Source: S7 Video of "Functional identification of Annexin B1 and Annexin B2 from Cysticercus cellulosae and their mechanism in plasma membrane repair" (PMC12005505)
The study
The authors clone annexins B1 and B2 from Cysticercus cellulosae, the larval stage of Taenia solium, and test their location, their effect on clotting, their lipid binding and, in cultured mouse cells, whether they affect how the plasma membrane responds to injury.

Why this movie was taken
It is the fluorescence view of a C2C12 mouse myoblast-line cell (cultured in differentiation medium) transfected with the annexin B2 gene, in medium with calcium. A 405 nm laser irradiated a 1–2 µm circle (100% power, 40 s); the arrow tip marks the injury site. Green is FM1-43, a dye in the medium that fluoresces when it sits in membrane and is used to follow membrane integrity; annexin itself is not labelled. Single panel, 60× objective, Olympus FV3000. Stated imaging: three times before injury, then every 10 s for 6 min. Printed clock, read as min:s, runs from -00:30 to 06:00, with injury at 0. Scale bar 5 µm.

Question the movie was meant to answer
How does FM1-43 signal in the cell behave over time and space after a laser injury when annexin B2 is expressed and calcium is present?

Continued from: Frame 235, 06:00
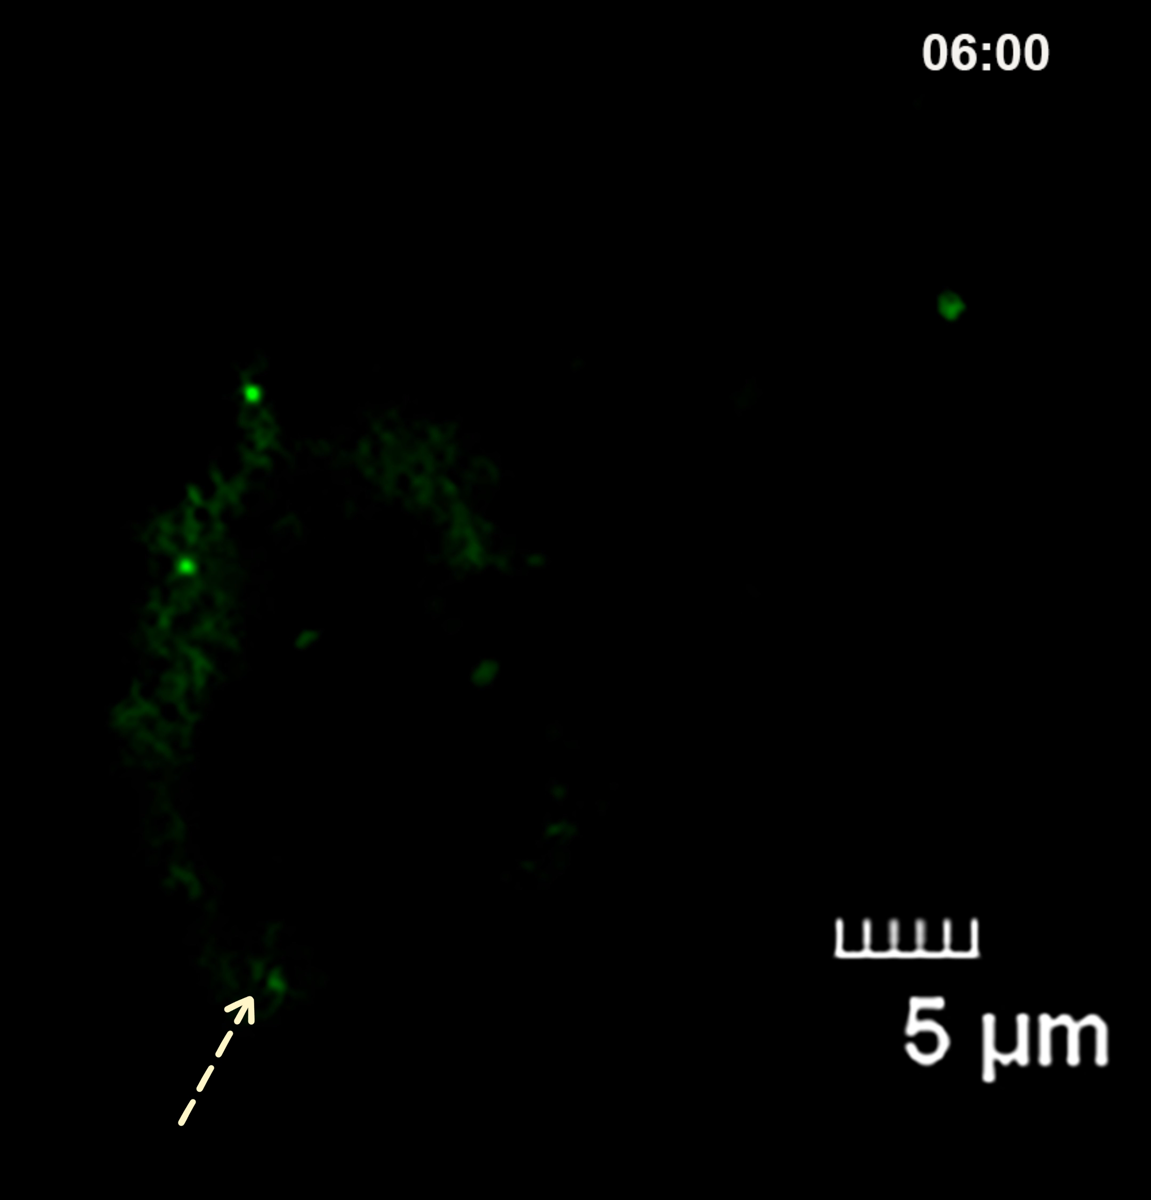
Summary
FM1-43 fluoresces in membrane but cannot readily cross a sealed bilayer, so signal inside the myoblast tracks dye arriving through a wound or by endocytosis. In other cells, calcium entering a wound recruits annexins and vesicle traffic that help close it.

Before injury (-00:30) the cell was almost dark, apart from a few bright spots and faint traces where the mesh later formed; signal was already creeping up. At 00:00 everything dimmed, including a loose particle outside the cell, and recovered by about 03:00, probably through bleaching and dye exchange or a focus shift. No flood of dye followed. The first new signal was a small spot beside the injury, just detectable at 01:10 and definite by 01:30; it grew until 04:40, paused, then rose again by 06:00 as patches spread around it. From about 02:10, patchy meshes 8–20 µm away passed their pre-injury level and brightened steadily to 06:00 within nearly fixed borders, with no plateau. Most of the cell stayed dark. The pattern fits a small breach with a persistent slow leak, or closure followed by endocytic uptake.

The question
With annexin B2 expressed and calcium present, FM1-43 signal rose slowly, stayed limited, and was still rising at 06:00. A local deposit formed at the injury (01:30, 03:00, 04:40), while most of the total gain occurred in distant meshes (compare -00:30, 03:00 and 06:00). No front spread from the wound.

The movie answers the repair question only partly. In the study's companion recordings, an ordinary cell without calcium filled far faster: clearly dyed membrane covered about 80 µm² at 01:00 and 185 µm² at 06:00, against 1 and 46 µm² here. An ordinary cell with calcium ended near 43 µm² and an annexin B1 cell near 68 µm². Limited entry therefore goes with calcium, but this comparison does not separate annexin B2 from the cell's own repair. Each condition is one cell, with unknown matching of injury and display, and annexin is unlabelled. Replicates measured against pre-injury signal are needed.

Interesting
1. The wound responded first and ended brightest per unit area, yet the cell gained more dye in total far away, in regions already faintly marked at -00:30. This suggests endocytosis or dye-loading of particular organelles, perhaps fed by a leak. The adjoining cell body formed no comparable mesh. Confidence is moderate that it is not a simple leak front, low on the compartment. Test: image uninjured cells equally long, block endocytosis, and co-label ER and endosomes.

2. The meshes, the wound deposit and scattered spots partly surround a dark region about 11 by 16 µm. In bright field only part of it is smooth and nucleus-like; the rest is granular cytoplasm without detectable dye. Much of the cytoplasm in this plane thus escaped labelling, and the nuclear envelope shows no continuous rim. Confidence is moderate for both. Test: add a nuclear stain and compare with a deliberately unsealed cell.

3. A compact spot about 14 µm from the wound, barely visible at -00:30, appears at about 01:40, then stays in place and brightens to the end. It coincides with a granule cluster at the margin of the nucleus-like region in bright field, so it is probably a perinuclear vesicle gaining dye. Confidence is moderate for the location, low for the identity. Test: collect z-stacks with endosome and nuclear-envelope markers.

